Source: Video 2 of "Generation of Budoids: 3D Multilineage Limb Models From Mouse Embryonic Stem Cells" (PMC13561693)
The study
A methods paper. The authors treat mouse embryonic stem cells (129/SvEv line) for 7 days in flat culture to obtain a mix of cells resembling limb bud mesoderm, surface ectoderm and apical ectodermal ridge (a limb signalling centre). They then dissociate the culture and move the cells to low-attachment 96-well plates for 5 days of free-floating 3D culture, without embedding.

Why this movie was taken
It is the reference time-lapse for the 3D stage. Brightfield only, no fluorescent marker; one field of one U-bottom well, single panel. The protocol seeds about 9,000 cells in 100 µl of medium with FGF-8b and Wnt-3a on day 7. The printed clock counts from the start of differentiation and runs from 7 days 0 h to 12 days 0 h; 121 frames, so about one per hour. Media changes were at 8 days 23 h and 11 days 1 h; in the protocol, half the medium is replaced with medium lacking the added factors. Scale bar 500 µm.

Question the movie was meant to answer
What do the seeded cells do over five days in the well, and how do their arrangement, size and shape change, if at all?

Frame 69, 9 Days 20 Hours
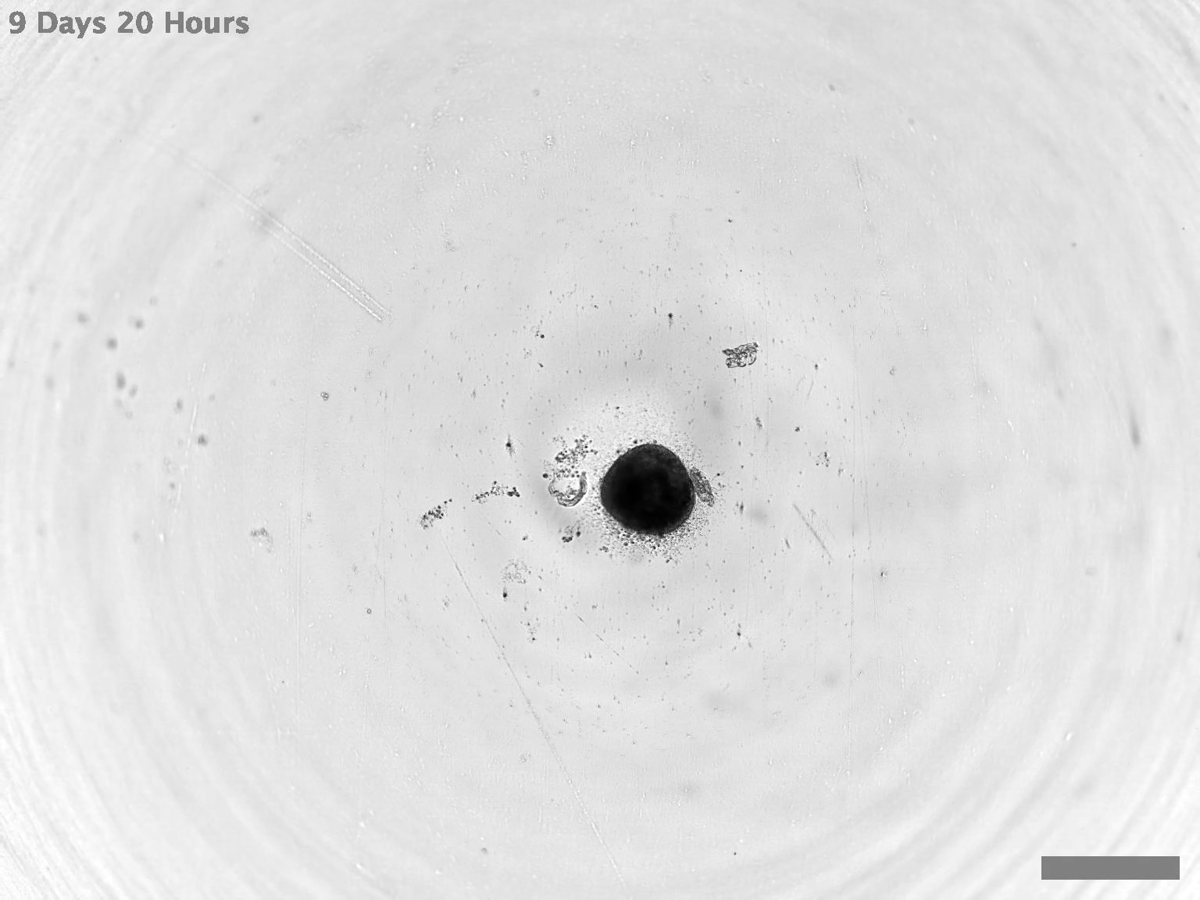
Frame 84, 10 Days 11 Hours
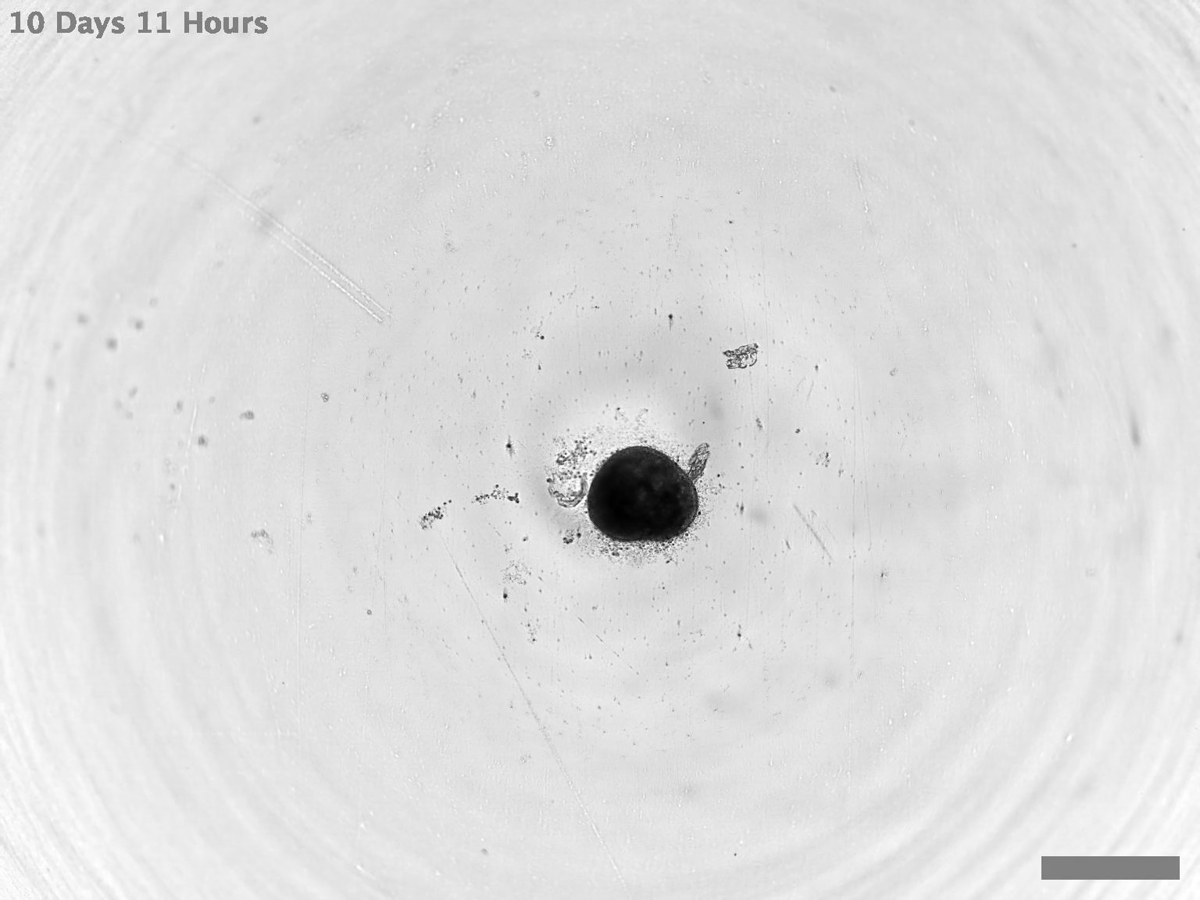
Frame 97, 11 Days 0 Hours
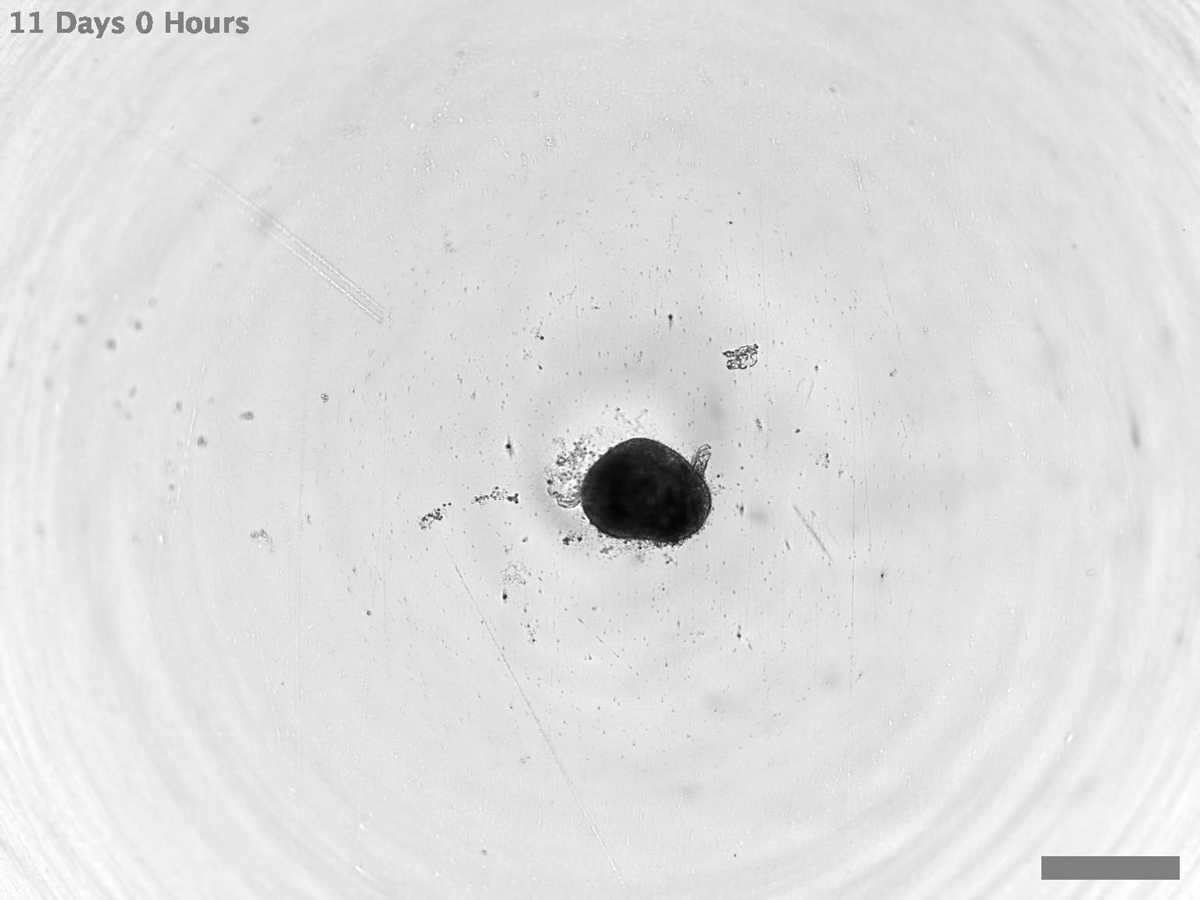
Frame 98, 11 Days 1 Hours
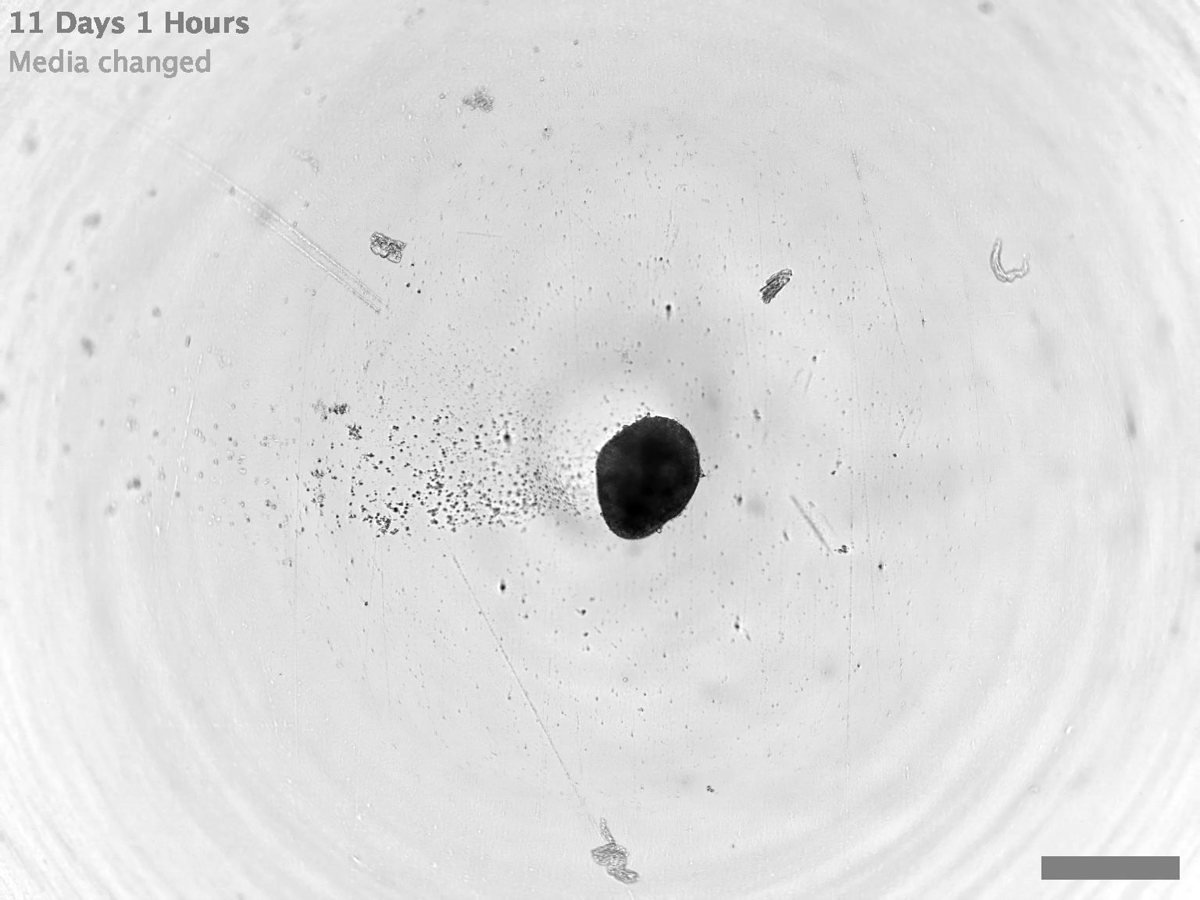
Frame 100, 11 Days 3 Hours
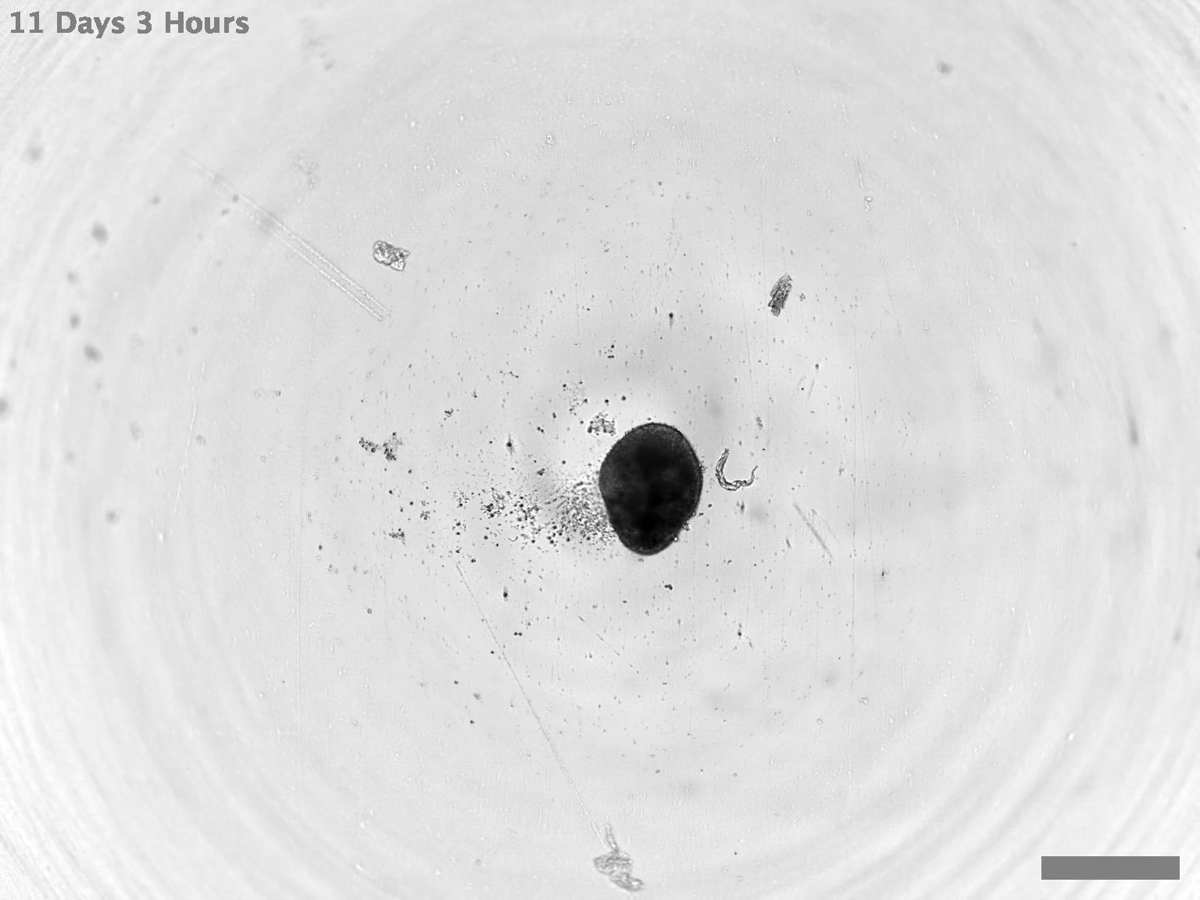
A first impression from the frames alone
Many loose cells reappear at the second medium change, so some that 'vanished' may have been hidden, not incorporated. The flanking halo largely disappears between 9 d 13 h and 9 d 15 h. By 11 d 0 h only a patch near the hook-shaped strand and a thin fringe remain visible. At 11 d 1 h the flow releases a plume more than 1 mm long, made of many separate round bodies, which looks like more than the halo visible an hour earlier. Inference: a reservoir of unbound cells may have lain beneath the core, or the core may have shed its surface cells. Either would weaken the reading that clearance meant uptake, and would mean that growth owes more to division or matrix. At 12 d 0 h a small pivot uncovers more of the later patch, which shows that covering does happen.

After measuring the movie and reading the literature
Washing reveals loose cells that seemed gone
In the one well filmed, both medium changes suddenly exposed two to three times more loose round bodies than were visible an hour before, so a well that looks nearly clean around a limb organoid is not proof that the loose cells joined it; where they had been was not seen.

What could not be tested comes first: nothing in this movie looks beneath the organoid, and the one indirect test, its transparency, gave no sign of a hidden layer. The reappearance itself is solid, in one well and at both of its two medium changes.

One hour before the second change 154 strong non-dust spots were visible; at the change there were 385, and eleven hours later 153. The plume reaches more than 1.1 mm from the organoid. Dark area rose from 33,600 to 60,500 µm², far outside the hourly variation of the quiet day before, and at every threshold tried. Focus sharpened too, but the equally sharp last frames show few extra bodies. At the first change visible material rose from 59,100 to 129,200 µm².

The loose cells are largely shed: the first aggregate had little close halo at 7 d 3 h and gained a dense one while compacting, and the authors expect shedding. Between 9 d 12 h and 9 d 15 h the remaining halo fell from 62,400 to 39,000 µm². Almost none of this was overgrown in place; cells moved inward, and the stills cannot say whether they went in or under.

Could the plume simply be the visible patch, spread out? Packing the plume bodies digitally back into that patch makes it about twice as dense as it was, so a substantial part came from out of view. Bodies then slid back and vanished near the organoid, although fringe cells had rested there for some 30 h with little loss. Covering fits this better than sudden uptake. I put concealment at about 60% and dislodging from the surface at about 23%, since the outline shrank 6% as the organoid turned. The first reader's pivot example fails: the uncovered strip is tiny and clear.

Real removal also happened: only about 28% of the area lost between the two changes came back at the second, against 63% at the first.

The growth question does not depend on the answer. The halo lost at frames 61-64 equals about 1% of the volume the organoid gained by the second change, and the whole earlier pool about 5%, so growth must come from within; division, enlargement and matrix are not separated.

The paper reports shedding, not the fate of shed cells; its Figs 1 and 3 could not be opened. A related ES-cell protocol equates a clean well with uptake. This is a modest caution.

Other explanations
1. Dislodged or shed from the core surface by the change (~23%). For: projected core area drops 128,200 to 120,200 µm² at frame 98 and 65,500 to 62,200 at frame 48; the frame-97 edge carries adherent bodies; the paper expects shedding. Against: the core turned about 75 degrees, which can change the outline without loss; the rim looks intact. Not excluded.
2. Only crowded or stacked visible cells made countable by spreading (~8% as the whole story; certain as a part). Tested by packing simulation: the visible patch was too sparse by 1.4-2.2 times. Residual doubt: the simulation assumes absorbances multiply and includes a few clumps that were already visible elsewhere.
3. Swept from outside the field or brought with medium (~8%). For: flakes move and new ones appear. Against: the plume fans out from the core and slides back to it.
4. Focus change or noise: rejected.
5. Uptake as the cause of the 9 d 13-15 h clearance: alive for part. A dark clump touching the core in frame 62 is gone in 63 as the outline bulges there. It does not explain the reappearance unless bodies were released again.

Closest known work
Nearest: PMC4692741 (opened, passages), mouse ES-cell aggregates in U-bottom wells: by 48 h aggregates look clean, having taken up all the cells in the well, with some shed cells at the bottom; they shed again after the Chi pulse. Same visual criterion and shedding; the passages read do not test whether clean-looking means taken up.
PMC12662206 (opened, passages), parent budoid paper: the Fig 4 legend says nonaggregated and shed cells, especially ectodermal, are seen on day 8. Same system, same kind of loose cells; no fate over time in the passages read.
PMC12056507 (opened, passages), tumour spheroids: shed dead-cell debris obscures the spheroid in brightfield, the converse geometry.
Left as new: the measured reappearance at 2 of 2 medium changes and the size limit on uptake. No paper measuring this was found in seven searches, which match titles and abstracts only.

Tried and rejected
Core transparency as a test for a hidden layer: no support. Dark residue in the footprint vacated by the core: ~1% at frame 98, uninformative after flushing; 30% at frame 103 is plume sliding back. Pivot at frames 119-121: uncovered strip clear, rise explained by focus and a flake. Body size as a live/dead marker: median ~10-12 µm in the plumes against ~14 µm at frame 2 but 9 µm at frame 3, so focus-dependent and inconclusive. Visible piling as the sole source: too sparse. First optical-density script gave no output and was rerun. Video 1: nothing comparable.

